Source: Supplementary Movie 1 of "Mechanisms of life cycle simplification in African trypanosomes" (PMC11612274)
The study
The authors compare genomes of Trypanosoma brucei isolates that do or do not depend on tsetse flies, then use CRISPR-Cas9 to swap both copies of chosen genes in a developmentally competent bloodstream line (EATRO 1125 AnTat1.1 J1339) and test the cells' phenotype.

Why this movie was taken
It belongs to a motility assay on Tb927.11.3400 (FAZ41, a flagellum attachment zone protein). These cells express the T. b. brucei version and are the control; the caption calls it wild type AnTat1.1, while the methods describe a synthesised TREU927/4 control sequence. Live parasites in HMI-9 medium under a sealed coverslip were filmed at 40x, one image every 0.25 s, 100 images (about 25 s; this file has 99 frames). Background was subtracted and contrast inverted, so cells should look bright on dark. Coloured lines are TrackMate tracks, drawn whole throughout; magenta circles appear to mark detected spots. The meaning of line colours is not stated. Single panel, no clock or scale bar.

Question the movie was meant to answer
How do cells carrying the T. b. brucei version of FAZ41 move, as a reference for cells carrying other versions?

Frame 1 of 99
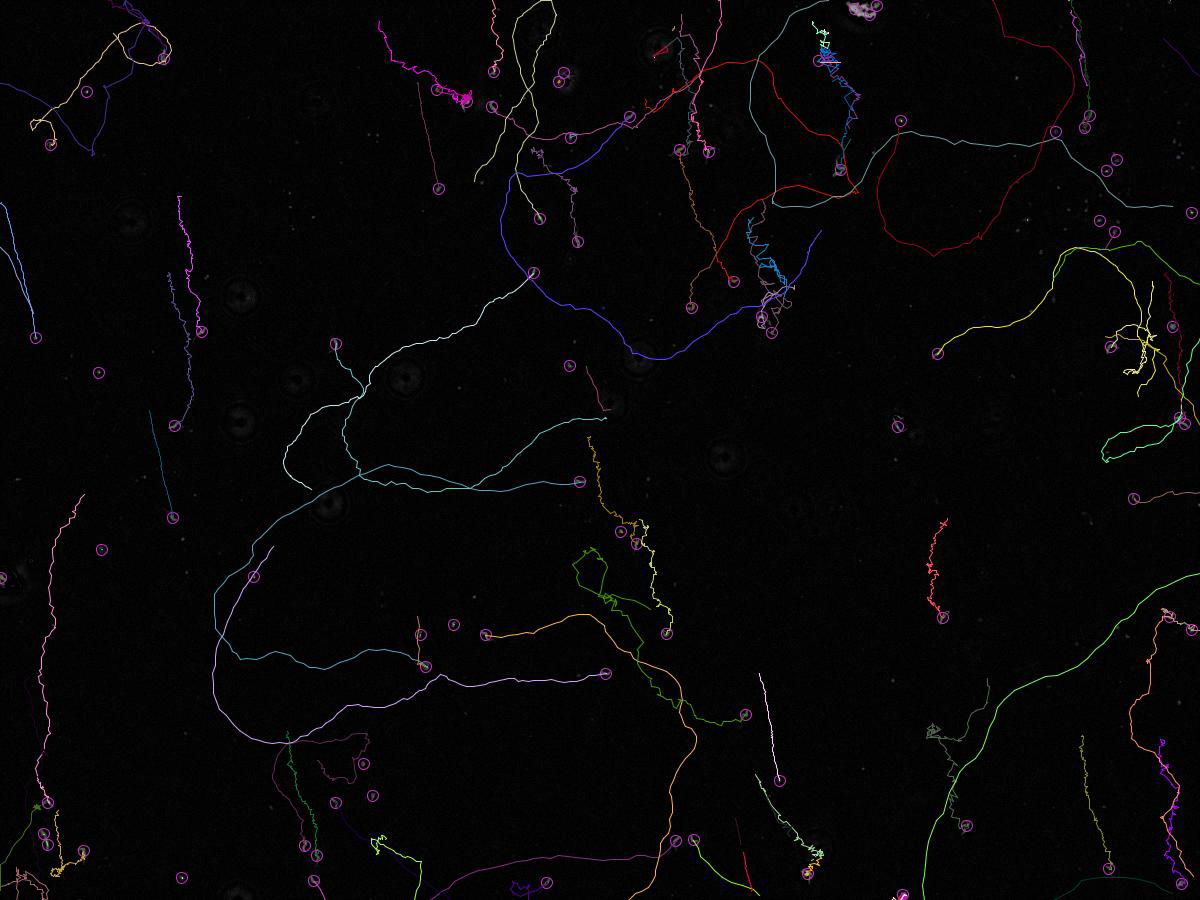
These are bloodstream-form *Trypanosoma brucei*, single-celled parasites that each swim with one flagellum. The flagellum leaves a pocket near the posterior end and runs forward along the body, held there by the flagellum attachment zone, the cytoskeletal and membrane junction to which FAZ41 belongs. From other work, dynein-driven waves travelling from tip to base pull the cell forward, flagellar tip first, and because the flagellum is tethered the whole body bends with each beat. Base-to-tip waves reorient the cell, so trypanosomes alternate runs with tumbles. These control parasites carry the *T. b. brucei* FAZ41, and their swimming sets the baseline for judging whether other versions alter this coupling.

The live population is sparse and mixed in its movement. Each parasite is a small, faint spot, too small here to show its flagellum or beat. Because the tracks are drawn whole, this frame already previews the recording: some cells will swim persistently along long, smooth arcs, while others will make tight, jagged paths with little progress, consistent with tumbling or wriggling in place. Many jagged or straight paths run roughly parallel, so fluid drift probably carries weak swimmers, and net displacement alone would overstate their propulsion. Tracks alone cannot reveal how FAZ41 acts.

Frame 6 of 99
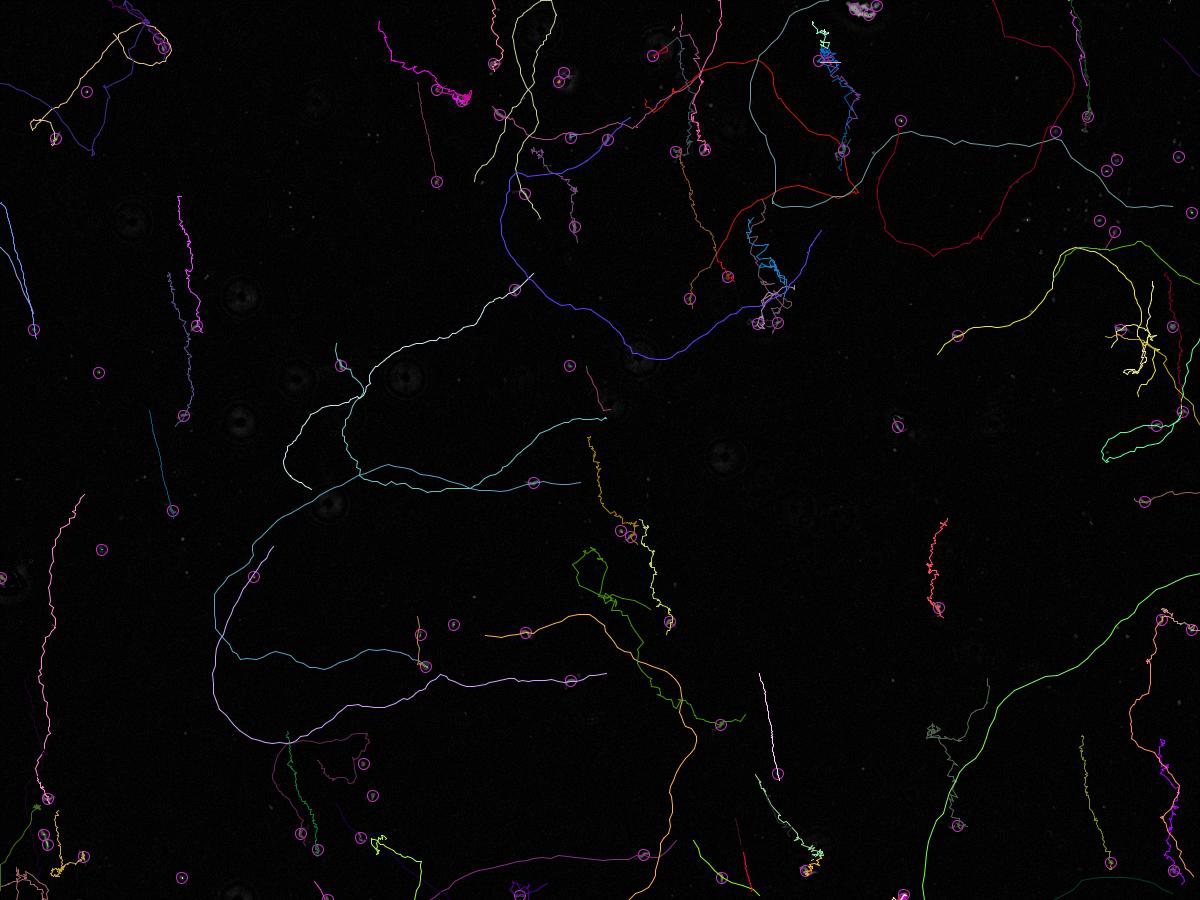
The persistent swimmers are making steady headway under their own flagella. Over this roughly 1.25 s, several parasites advance smoothly along their paths in different directions, some toward each other's side of the field, so a common current cannot be carrying them. Their progress in nearly every frame fits sustained forward propulsion, probably repeated tip-to-base waves transmitted to the body through the attached flagellum, though the beat itself is unresolved.

Other cells barely progress. Many, both jittery and smooth-pathed, shift a short distance in the same direction, several times less than the fastest swimmers, which supports the earlier suggestion of drift. About a third of the marked spots stay put while neighbours drift, so the fluid rather than the stage is moving. These fixed spots keep nearly the same shape and brightness, so most are probably debris or immotile cells stuck to the glass rather than beating parasites. Jittery cells probably still beat, but with bends or reversals that cancel. This control population therefore already includes poor swimmers.

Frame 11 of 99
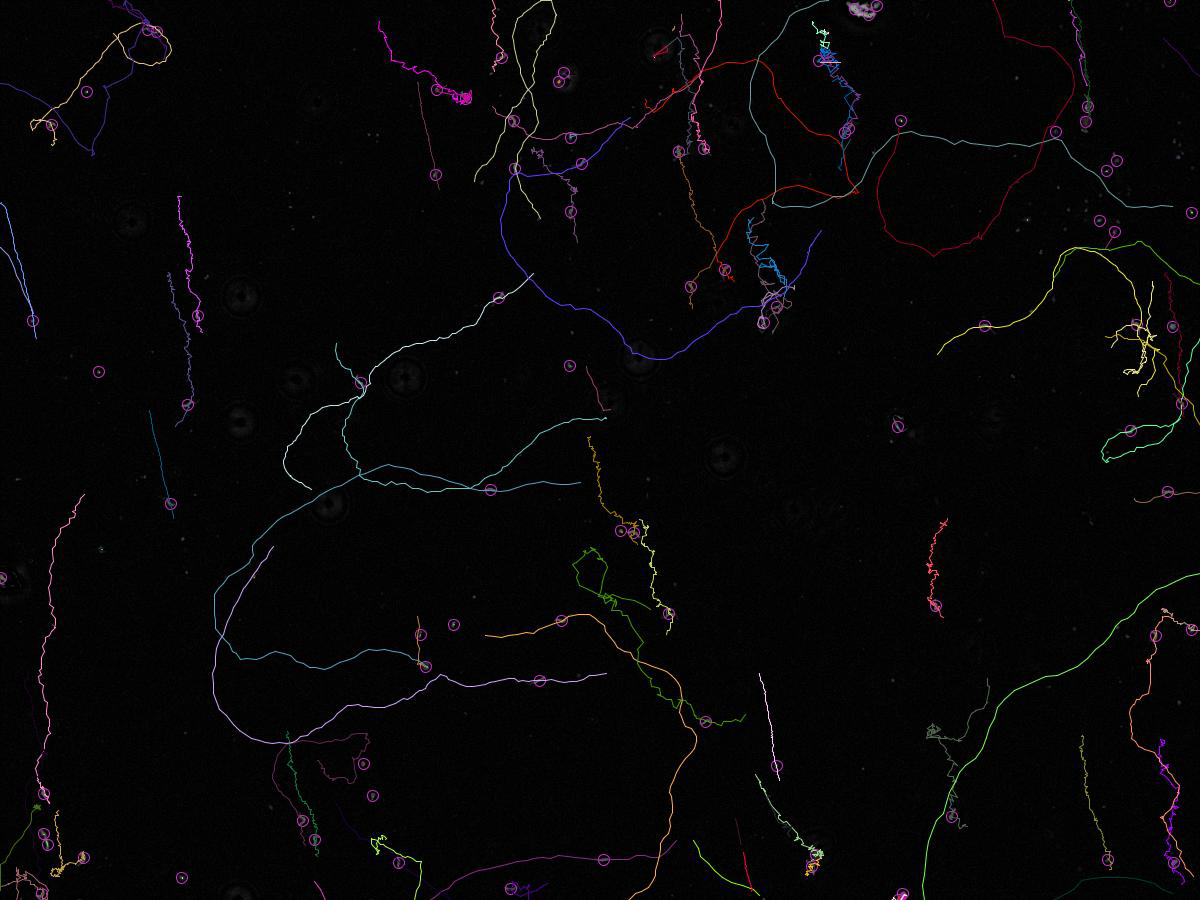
The strong swimmers keep up propulsion without a pause. One parasite near the centre of the field advances by nearly equal steps each quarter second, and another rounds a gentle bend at almost unchanged pace. At this scale viscosity stops a cell almost at once when thrust ends, so this steady progress means their flagella are still driving them. From other work, the flagellum beats many times per second, so each step probably averages several waves; small beat-to-beat irregularities would be hidden. The gentle turn fits a slightly asymmetric beat or helical swimming rather than a tumble.

Weak movers still creep together in the drift direction, while the fixed spots remain. One jittery cell has hardly advanced, yet the track drawn for it later opens into a long run. That track crosses another cell's track just where the run begins, so the line may join two different parasites; it is not yet evidence that a weak cell can recover its swimming.

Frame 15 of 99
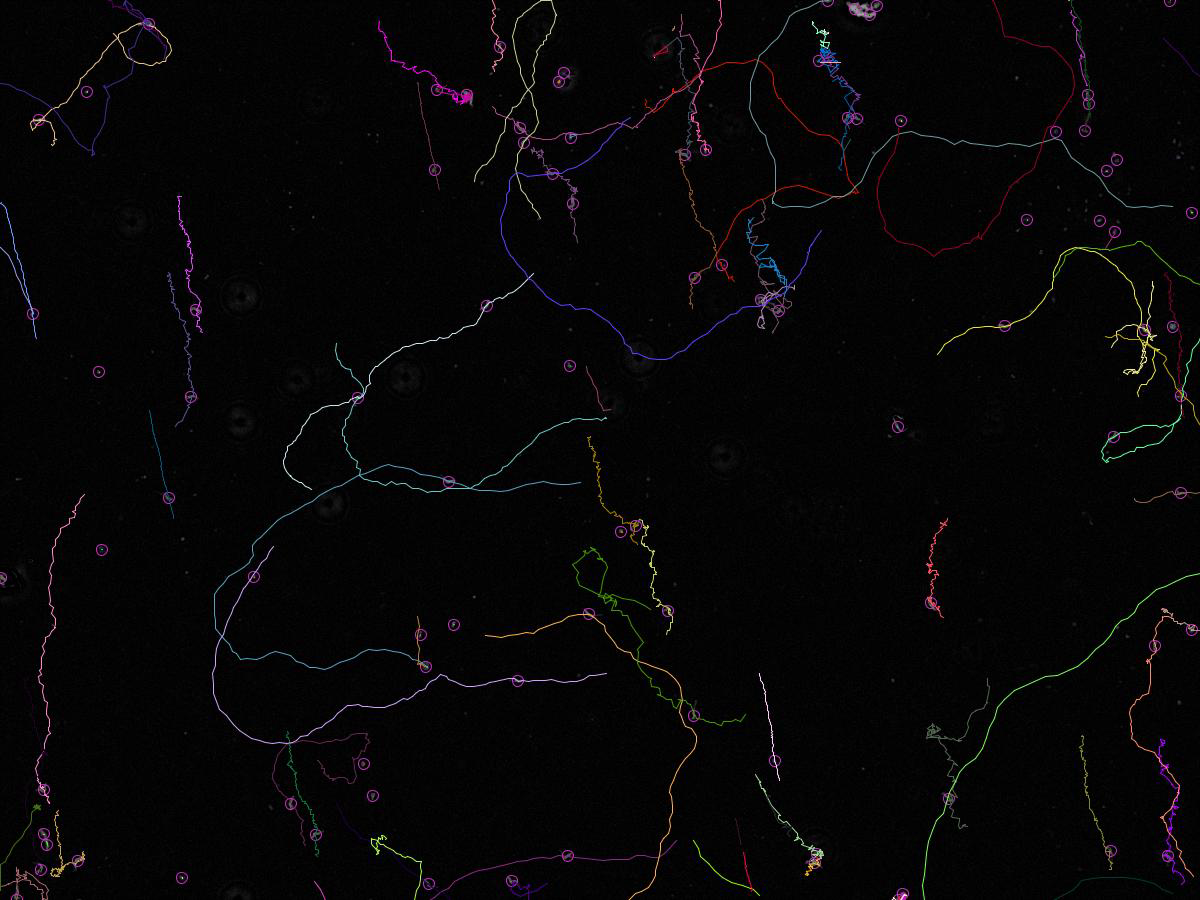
The propelled cells keep swimming while drift carries the weak movers, and the spread in pace among the swimmers is now clear. Over this second, the fast parasite near the centre covers about seven times the drift distance, in steady quarter-second steps. A slower one nearby advances only about a third as far, yet part of its motion runs against the drift, so its flagellum must be supplying thrust. Such differences within one genotype probably reflect beat frequency, waveform, cell-cycle stage or closeness to the glass, none of which is resolved here.

A jagged track need not mean a cell without propulsion. In one close pair whose tracks are tangled, one member travels several times farther than drift while its neighbour hardly moves, which fits a brief directed run between reorientations. The jittery cell whose drawn track leads into a long run still moves at little more than drift speed. A second, slightly faster weak mover lies close to it, on the other track that meets at the same crossing.

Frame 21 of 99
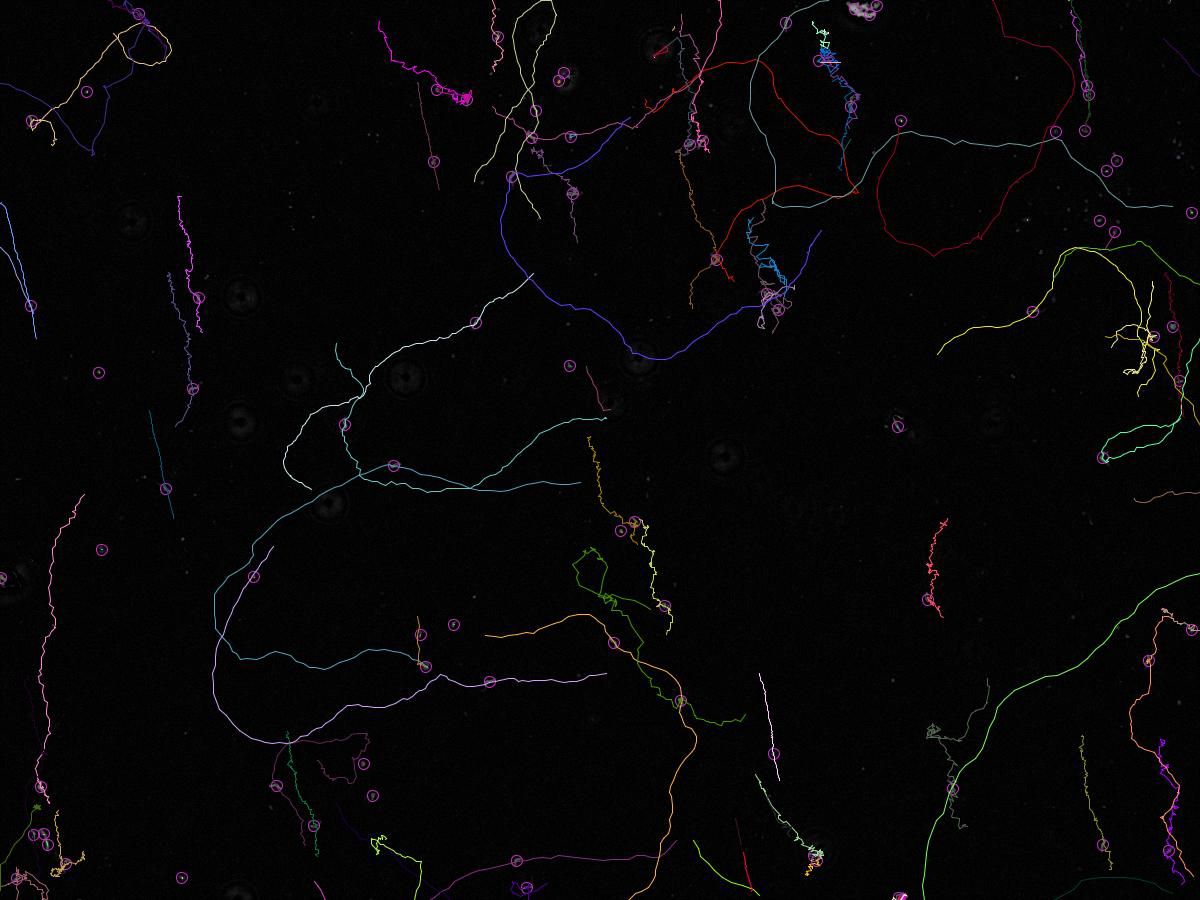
The swimmers keep up thrust, and one now shows how these parasites change course. Above the middle of the field, a cell that had run nearly straight shortens its steps over the last half to three-quarters of a second, to about half its earlier advance, then begins to turn sharply. That fits forward propulsion being partly withdrawn as the cell reorients, perhaps through a brief base-to-tip wave or an asymmetric beat, though tilting out of the focal plane would also shorten its apparent steps. By contrast, a slower swimmer rounds its bend while still advancing against the drift, so turning does not always require a stop.

Nearby, two weak movers meet. One, an elongated cell, turns toward its neighbour and gathers pace to about two and a half times drift speed, partly across the current, so its flagellum is already driving it. The neighbour is only carried along with the fluid. Their detections merge at the end of the interval; the cells may be touching or passing at different depths.

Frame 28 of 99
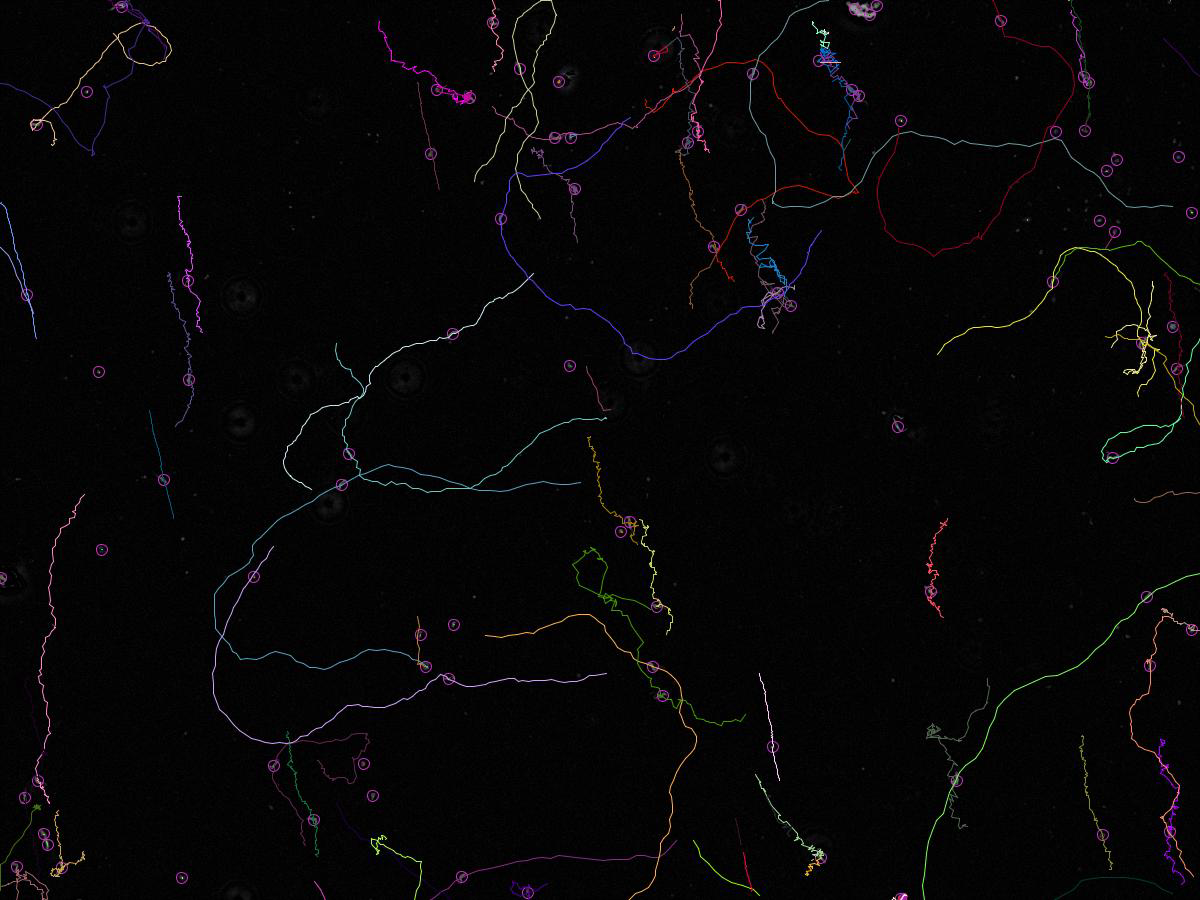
One of the weak movers switches into directed swimming. The two cells whose detections had merged stay joined for roughly half a second. They then separate: the more passive one creeps on with the drift along its old line, while an elongated cell emerges on the far side and builds up to about eight times drift speed. Its shape and line of travel continue those of the cell that approached, which was already speeding up, so the likeliest reading is that this parasite swam past its neighbour while gaining thrust. A shift to sustained tip-to-base waves would explain it. Contact need not be the trigger, since the acceleration began before the cells met.

The sharply turning cell completes its reorientation and recovers its pace, its steps roughly doubling. It now heads against the drift, so its flagellum must be driving it. At one side of the field, a second swimmer slows to under half its pace as it doubles back through a narrow hairpin. Both support a slow-turn sequence, though a tilt out of the focal plane could exaggerate the slowdowns.

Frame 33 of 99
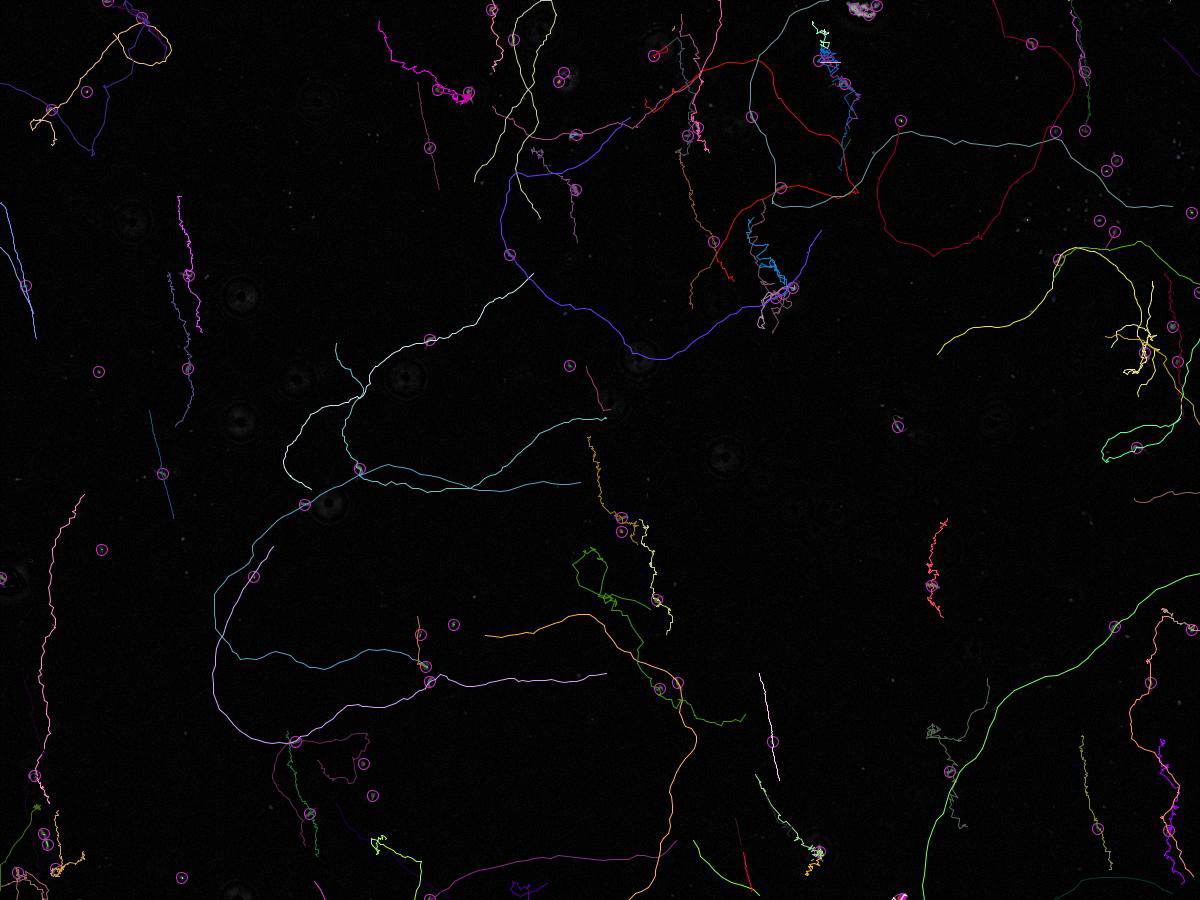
The parasite that switched from weak movement to swimming sustains its run, and so does the one that turned sharply. After separating from its neighbour, the first advances in nearly even steps, at about seven or eight times drift speed. A brief release from a tangle would not carry it this far, because viscosity would stop it at once, so its flagellum must keep driving it. What started the run is still unknown. The reoriented cell also keeps an even pace while curving gently against the drift, which suggests its propulsion has stabilised, probably through repeated tip-to-base waves.

Two other cells pass close together: a swimmer goes by a weak mover and continues, while the weak mover simply drifts on. Close passage therefore need not start a run, although the cells may have been at different depths. At one side of the field, another cell leaves a narrow hairpin bend, so large changes of heading can be followed by directed swimming. Jittery cells still make little net progress.

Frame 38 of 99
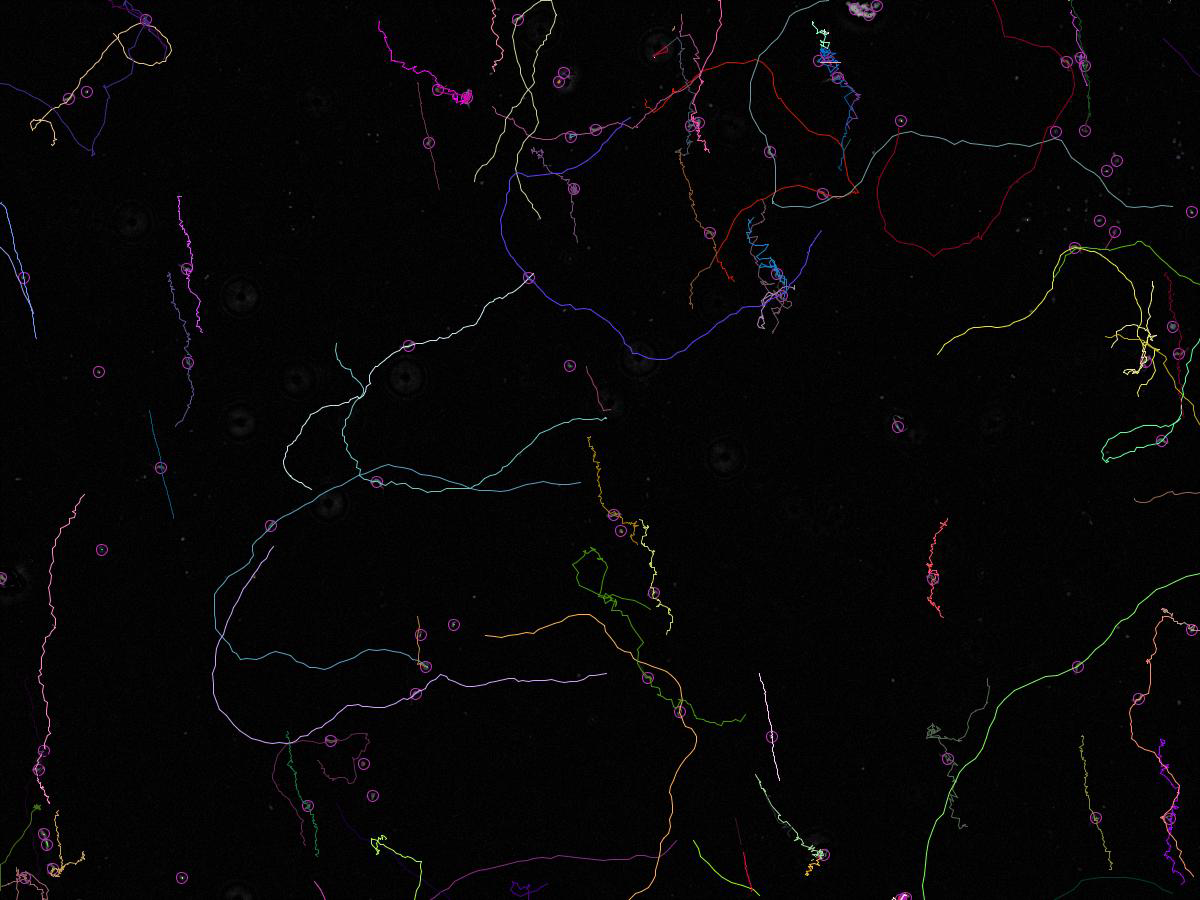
The active parasites keep their directed runs going, and none of those I can follow clearly drops back to drifting. The cell that gained thrust still covers about eight times the drift distance in near-equal steps, about three seconds after it set off. That favours a lasting change to productive beating, probably dominated by tip-to-base waves. The sharply turned cell keeps advancing against the drift at nearly six times its pace. The cell leaving the hairpin bend also keeps going, so a large reorientation does not end propulsion.

Near the upper middle, a single detection resolves into two: one spot stays almost still while a slower swimmer moves away across the drift at nearly four times its pace. That swimmer had been heading steadily toward the spot, so it simply passed over or brushed a stuck cell or debris and kept its course; contact did not start its run. Jittery cells still shift irregularly with little net gain, so the control baseline remains broad.

